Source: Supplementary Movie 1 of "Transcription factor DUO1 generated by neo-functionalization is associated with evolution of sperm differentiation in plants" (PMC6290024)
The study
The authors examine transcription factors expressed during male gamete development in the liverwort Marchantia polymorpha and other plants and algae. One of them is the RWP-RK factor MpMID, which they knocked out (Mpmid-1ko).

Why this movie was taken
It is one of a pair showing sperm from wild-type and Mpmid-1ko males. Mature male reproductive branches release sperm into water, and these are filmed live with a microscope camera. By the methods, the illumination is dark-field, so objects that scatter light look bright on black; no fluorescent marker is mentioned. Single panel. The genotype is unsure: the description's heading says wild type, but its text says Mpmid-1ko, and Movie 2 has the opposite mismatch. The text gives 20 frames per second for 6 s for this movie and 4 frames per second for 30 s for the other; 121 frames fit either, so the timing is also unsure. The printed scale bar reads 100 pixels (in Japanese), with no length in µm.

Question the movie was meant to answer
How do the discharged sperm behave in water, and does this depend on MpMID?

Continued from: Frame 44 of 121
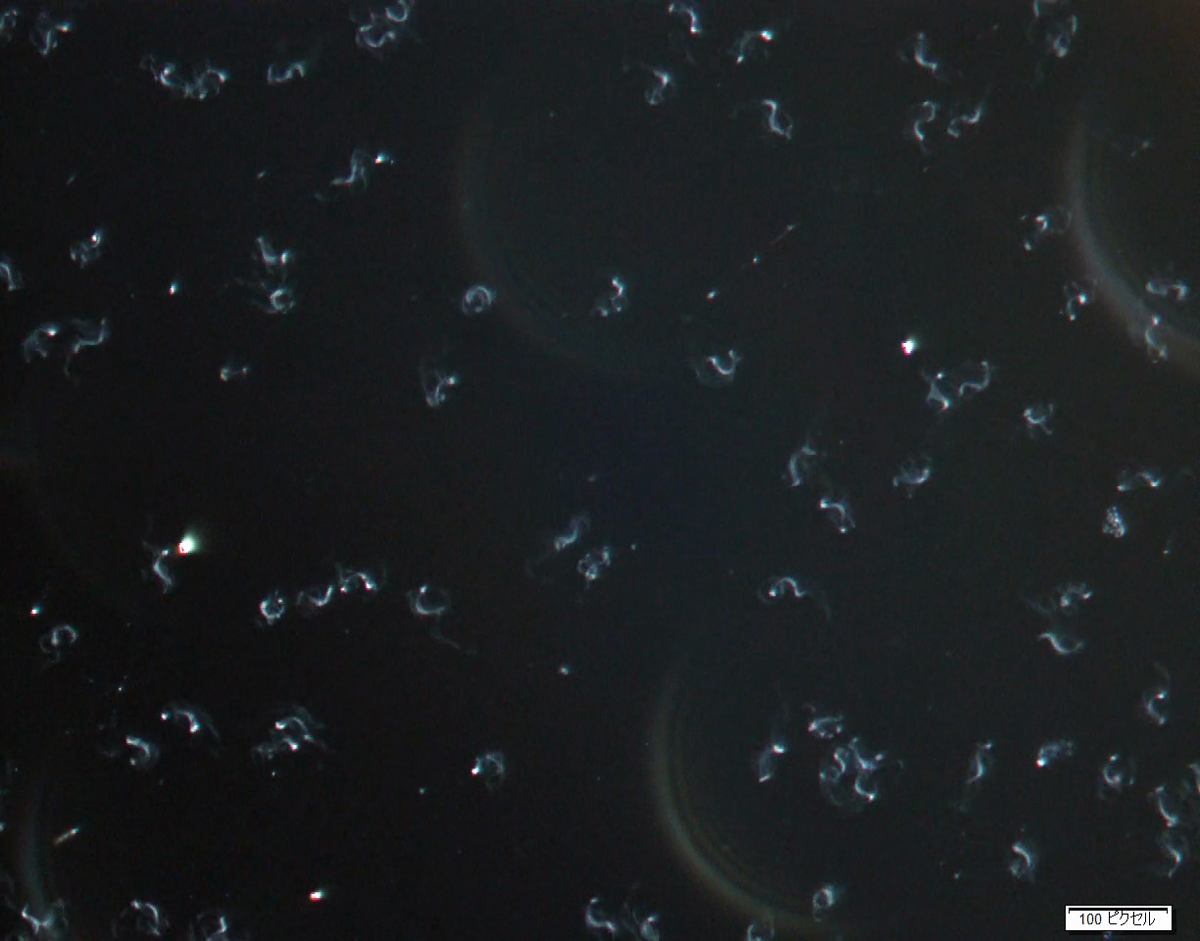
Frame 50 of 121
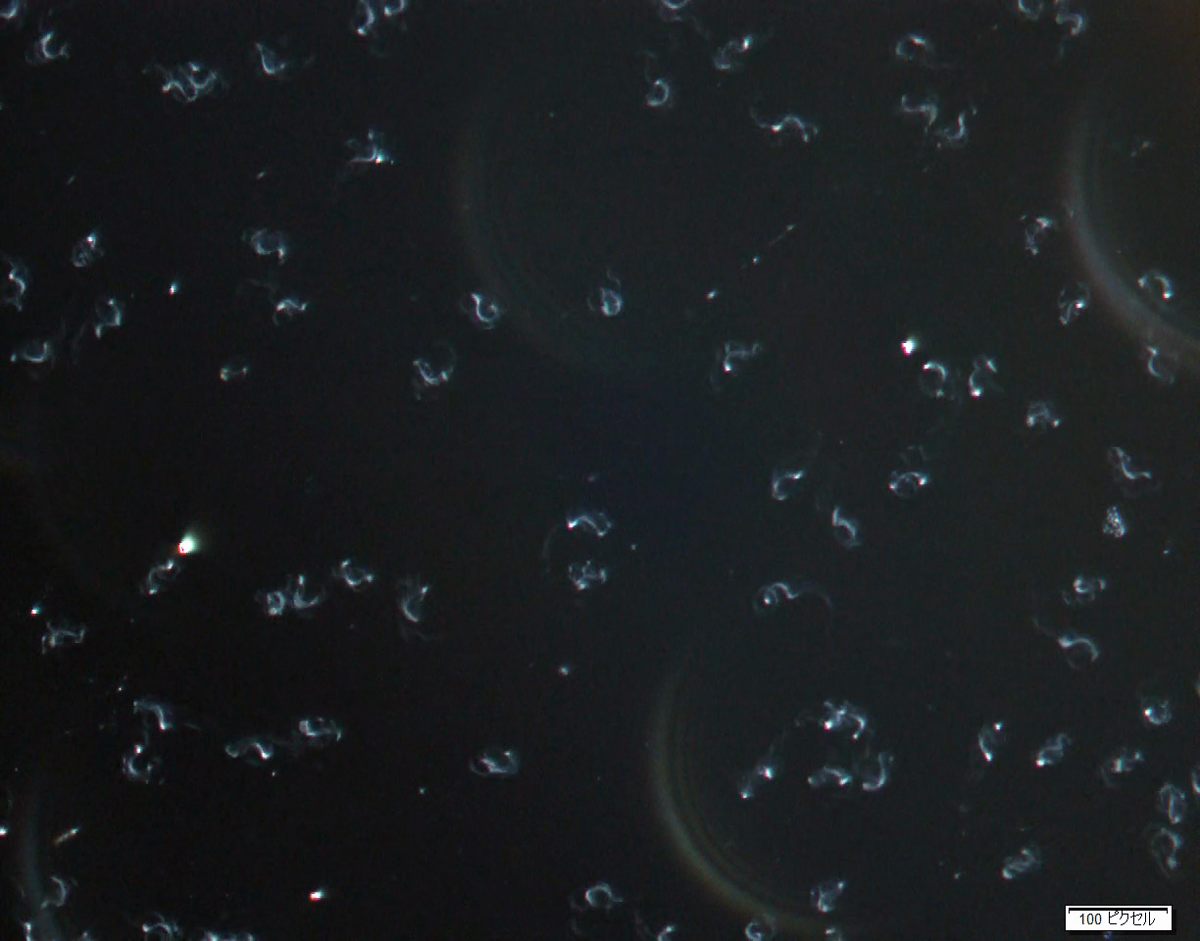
The sperm still spend most of their thrust on rolling, while the non-rolling cell goes on without it. It keeps its arched outline and long, curved trailing filament through nearly the whole interval and advances only about a quarter of a body length, its slowest stretch so far, before the arch tightens and its heading swings further round the same curve. Neighbours meanwhile keep changing outline. A sharper turn or a dip in flagellar drive could explain the slowing.

Another sperm advances about half a body length with its filament behind while its outline changes repeatedly, again coupling roll to thrust. One swings lengthwise, then back crosswise, its filament curving round and then trailing again; this looks like a temporary deviation in heading. The sperm at the brightest and smaller fixed spots both turn but remain beside them, favouring mechanical hindrance or light attachment.

The crowded knot opens into distinguishable cells and another overlapping pair parts, so even multi-cell contacts can undo themselves, while two members of a nearby chain draw together. The genotype remains unresolved.

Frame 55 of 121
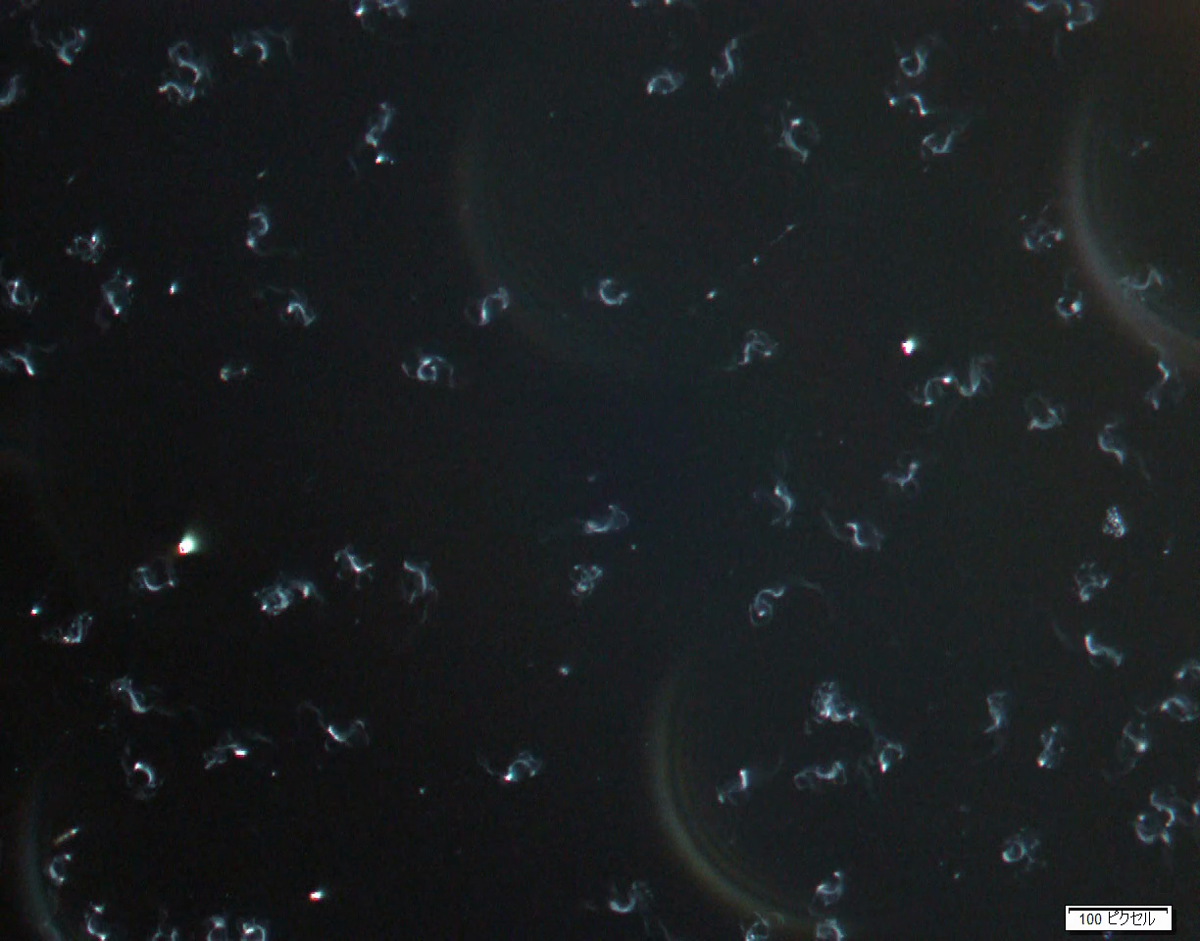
Sperm still lose much of their thrust to rolling, but two neighbours clearly show self-propulsion. They creep in opposite directions, each about half a body length, widening the gap while a filament extends behind each toward the other. That rules out drift for them and fits flagella swept backward past the body. Another sperm advances similarly as its outline switches from arch to S, its filament still trailing: rolling again accompanies thrust.

The non-rolling cell keeps its long curved filament and nearly the same outline as it advances about a third of a body length, its heading still bending the same way, while a nearby sperm swings from lengthwise to crosswise. A steady, same-sided turn with an unchanged outline fits a lopsided beat acting on a cell that keeps one face to the glass; adhesion would not carry it along a curve.

Two sperm beside a fixed bright spot close into an end-to-end contact, while another close pair parts. A crowded pair rearranges from side by side to stacked without separating, favouring light entanglement. The sperm at the brightest spot turns but stays there. The genotype remains unresolved.

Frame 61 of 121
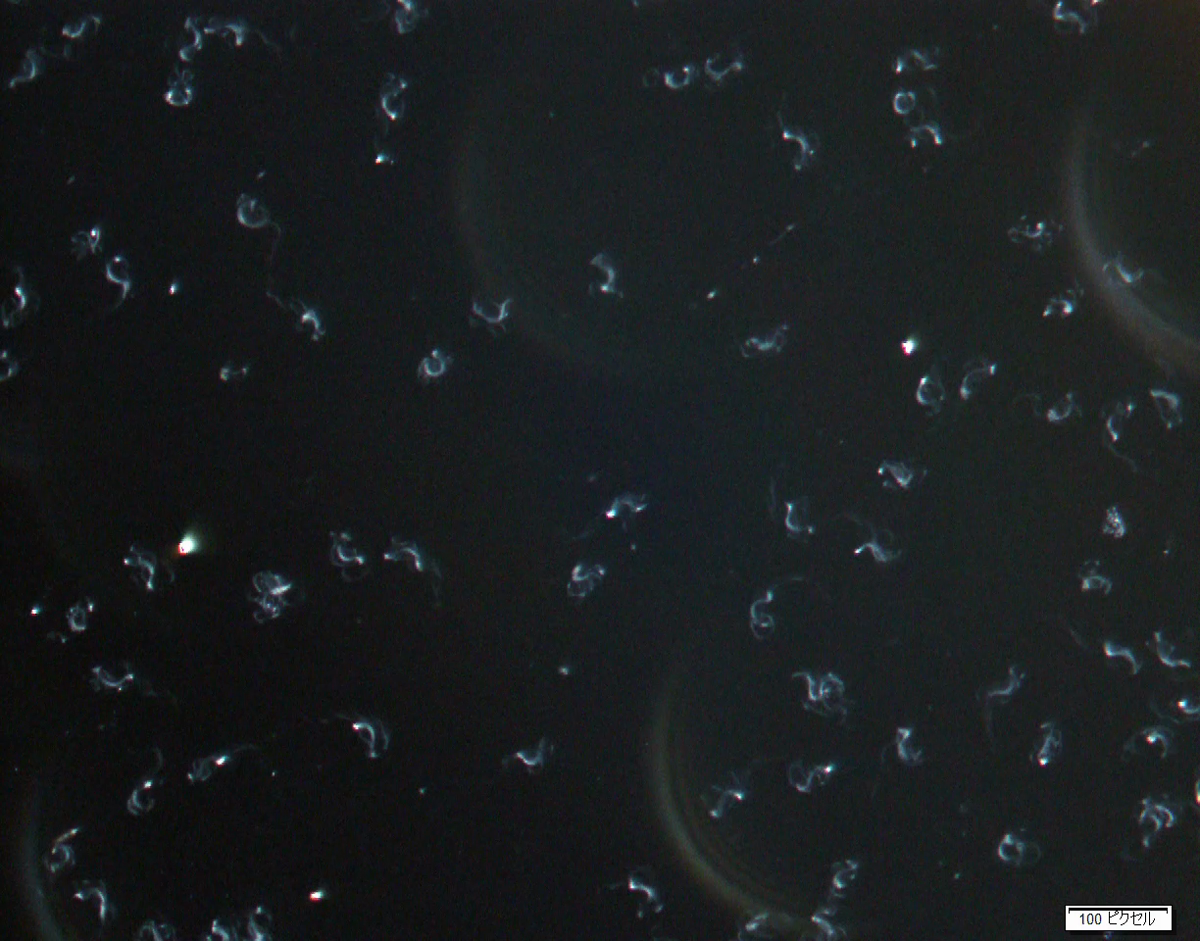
Sperm continue to divide their thrust between rolling and slow progress, and the pair creeping apart raises a new possibility. Their gap widens further, and their trailing filaments now line up as one thin, nearly continuous thread, while one body turns into a ring. Either each flagellum simply trails toward the other cell, or their tips have caught and are being pulled straight, which would be a tether that wastes thrust. Whether they part will help decide.

Elsewhere, one sperm rolls through a crescent and then advances about half a body length as an S, its filament straightening out behind it. The non-rolling cell still holds its looped outline and long curved filament, and moves on by roughly a third of a body length, now facing nearly opposite to its heading some forty frames earlier. It is swimming round a curve, not sitting still.

The end-to-end pair beside the fixed spot opens again, so that contact was brief. The crowded pair stays joined while changing outline, and another chain folds into a compact knot, favouring light entanglement there. The genotype remains unresolved.

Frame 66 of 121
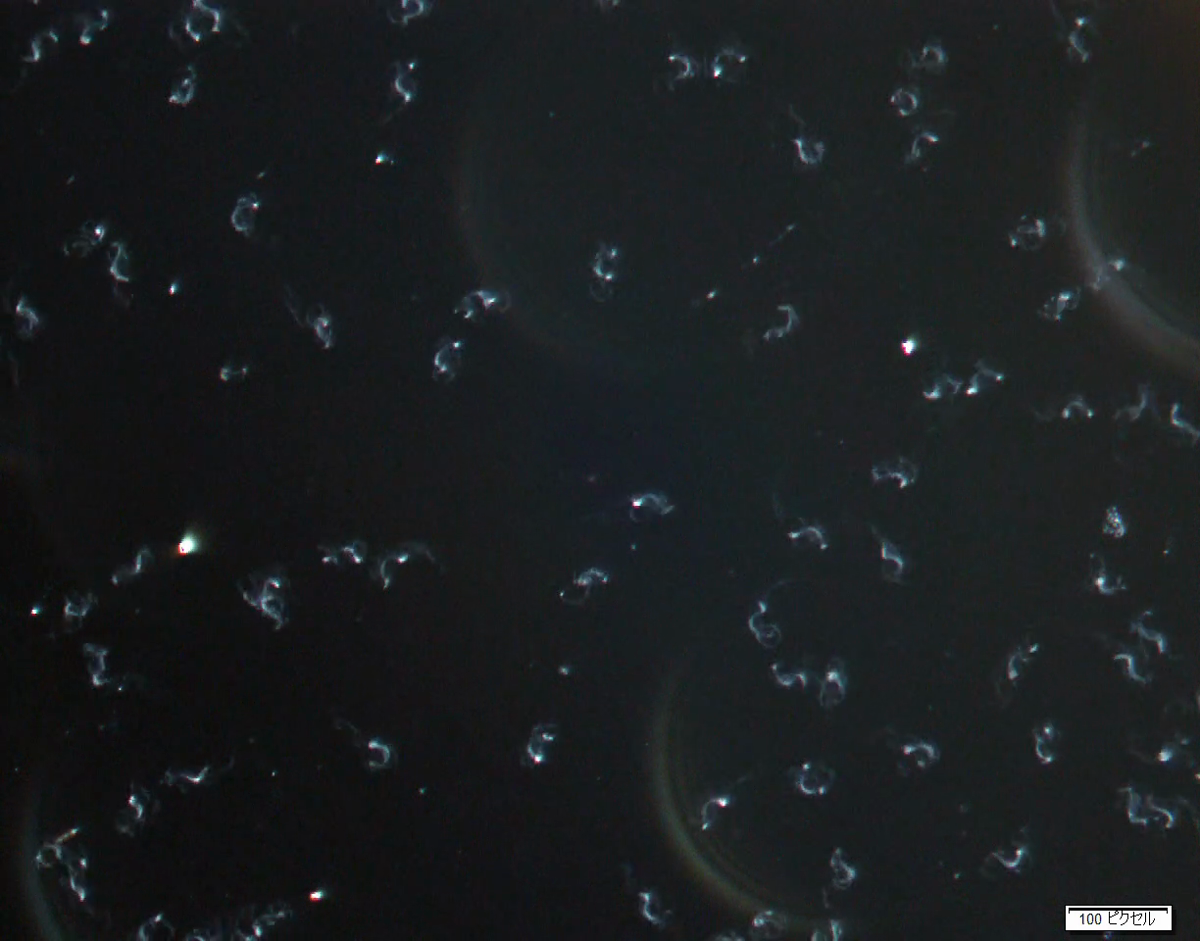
The possible tether between the two sperm creeping apart gives way or proves illusory: the near-continuous thread is gone, leaving a short filament behind one cell. Neither body springs forward as it disappears; one creeps on a little while the other mostly tilts from ring to narrower loop. This favours two flagella that simply happened to line up, though quiet release of a weak contact would look similar.

Elsewhere, rolling still accompanies slow thrust. One sperm advances somewhat more than half a body length away from its earlier trailing filament, and another creeps forward with a long filament sweeping behind before its body arches. A neighbour turns from crosswise to lengthwise. The non-rolling cell keeps its loop and curved filament and advances about a third of a body length further round its curve.

A compact knot opens stepwise into two adjacent sperm, showing that even close packing can loosen, while two separate neighbours converge and lie alongside each other. The genotype remains unresolved.

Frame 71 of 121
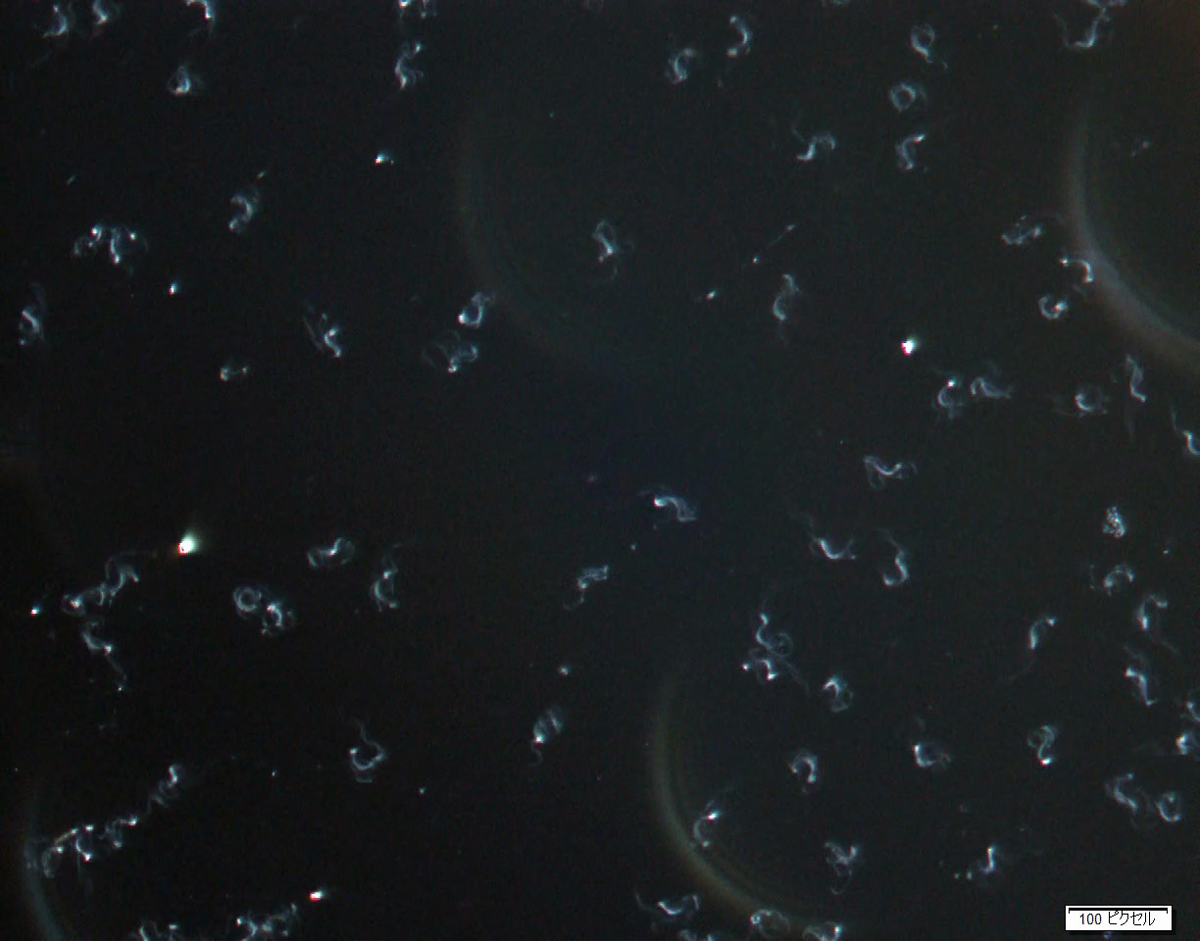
Rolling still dominates, but one sperm now swims into the non-rolling cell. It leaves a neighbour, advances roughly half a body length or more with its filament stretched back toward that neighbour, and ends pressed against or overlapping the looped body. The looped cell keeps its outline and goes on curving slowly forward, so the encounter neither stops it nor sets it rolling, and the two may lie at different depths.

Nearby, another sperm swings from crosswise to lengthwise and then to a hook, gaining about half a body length with its filament trailing, so turning and thrust again occur together.

The sperm that had stalled at the brightest fixed spot has turned round and now swims away from it by more than half a body length, its filament trailing toward the spot, until it meets a neighbour. It was hindered there, then, and not firmly stuck. A compact group opens into a ring-shaped sperm and its partner, while several sperm elsewhere line up as a loose chain. Headings remain unrelated and the genotype unresolved.

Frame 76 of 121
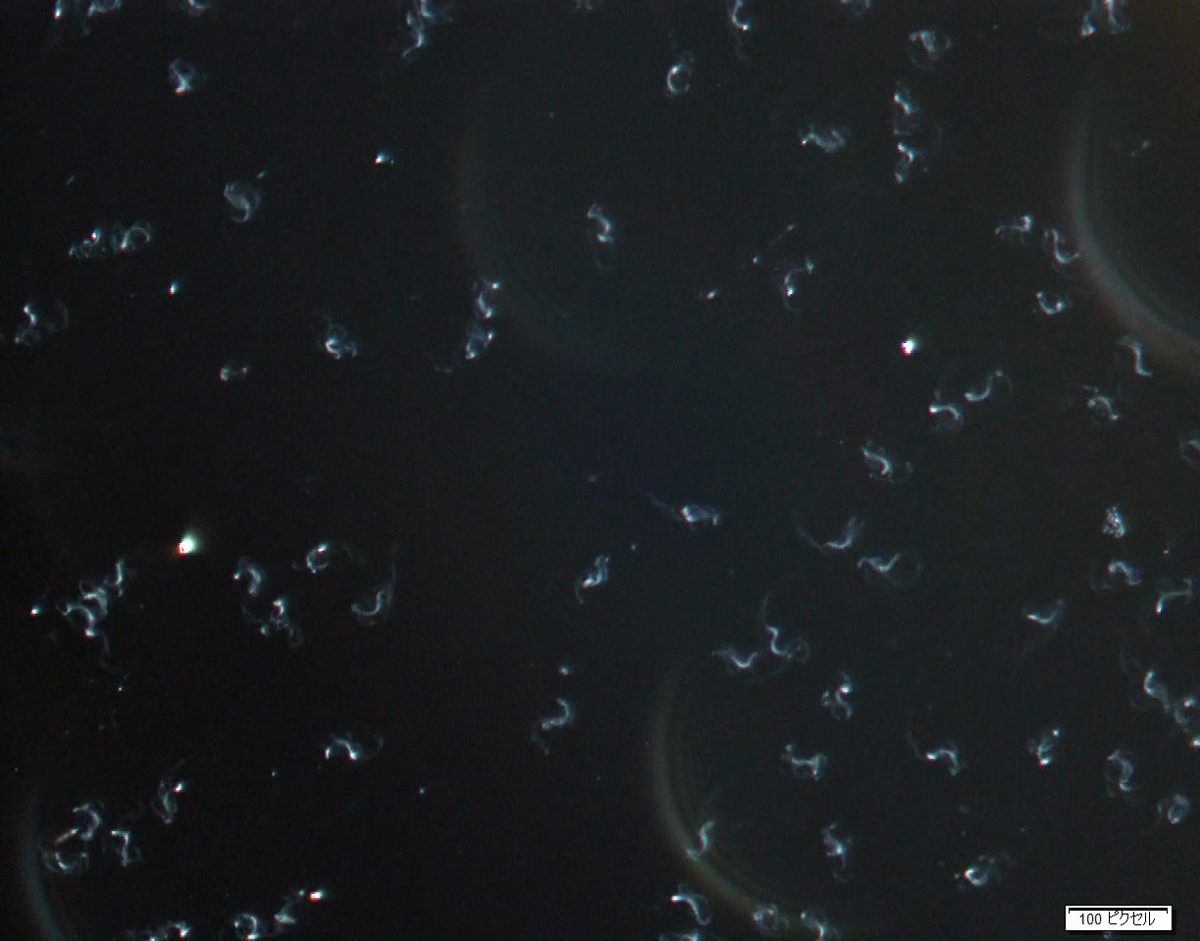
The sperm that pressed against the non-rolling cell now parts from it and moves off by roughly half a body length. The looped cell keeps its outline and long filament and advances about a third of a body length further round its curve. The meeting was therefore a brief contact or a crossing at different depths, and it left the looped cell's course intact.

Elsewhere, one sperm advances about half a body length as its body rolls, leaving a long, nearly straight filament behind, consistent with a backward-swept flagellum. Another stays lengthwise for several frames, then swings crosswise within one or two, so reorientation can be abrupt after a steadier spell.

A ring-shaped sperm and its partner draw apart while turning, whereas three sperm near the brightest fixed spot tighten into a knot, so encounters still form and dissolve without a shared heading. The genotype remains unresolved.

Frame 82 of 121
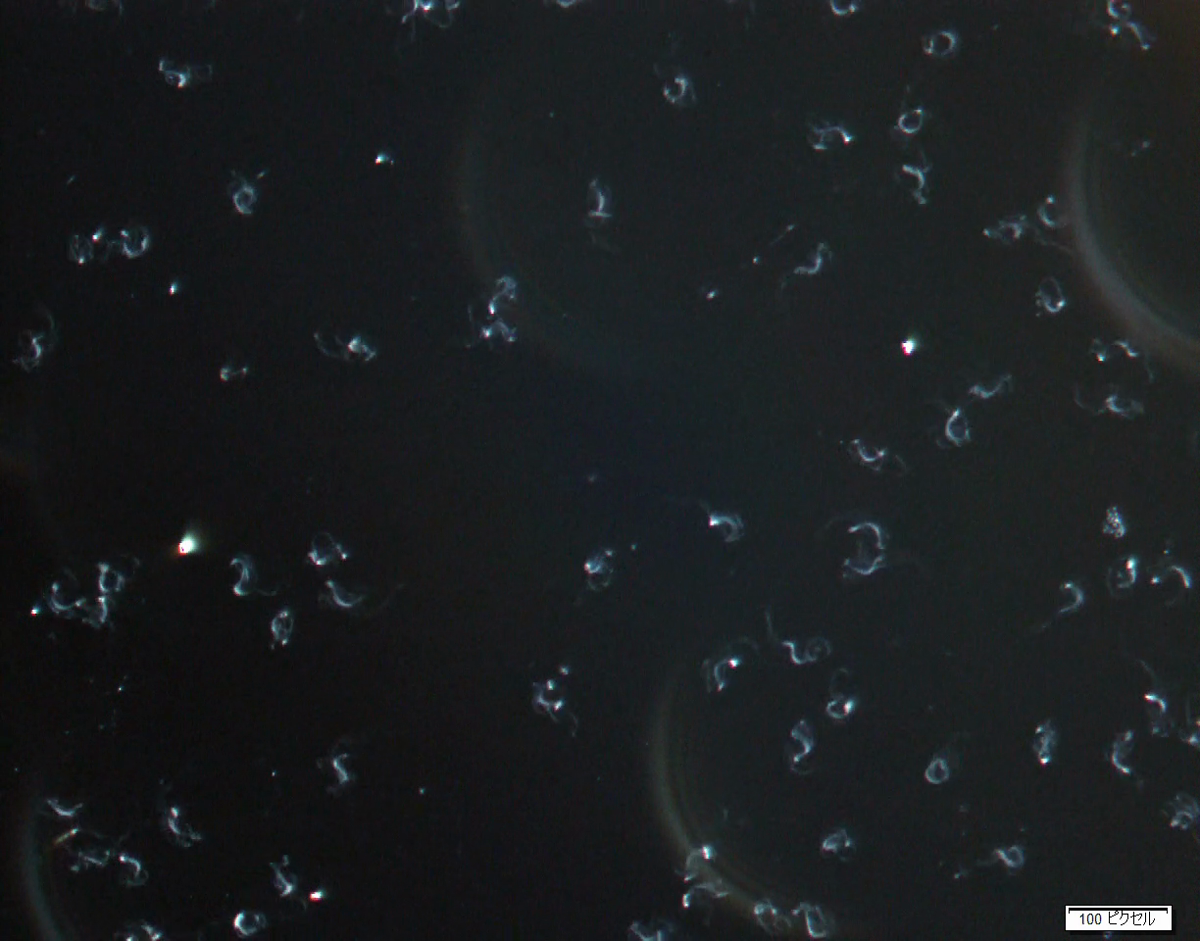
The sperm still roll more than they travel, but the one that had a long, straight filament behind it now shows how regular slow thrust can be. It gains ground by similar small steps in nearly every frame, roughly half a body length in all, while its outline flips and the filament ends shorter and curved. Another advances on a slight diagonal, changing from crescent to hook with its filament trailing. In both cells, rolling seems to accompany sustained drive.

In contrast, a sperm that began as an S with a trailing filament folds into an arch and then a clean ring almost in place, which fits a stiff coil tipping end-on.

The non-rolling cell advances loop-first by about half a body length, keeping its S, loop and filament throughout. It matches its rolling neighbours in ground gained, which argues against weak beating as well as firm attachment to the glass.

Two neighbours advance past each other until they lie stacked as facing arcs, while the knot near the brightest spot loosens but stays grouped. The genotype remains unresolved.

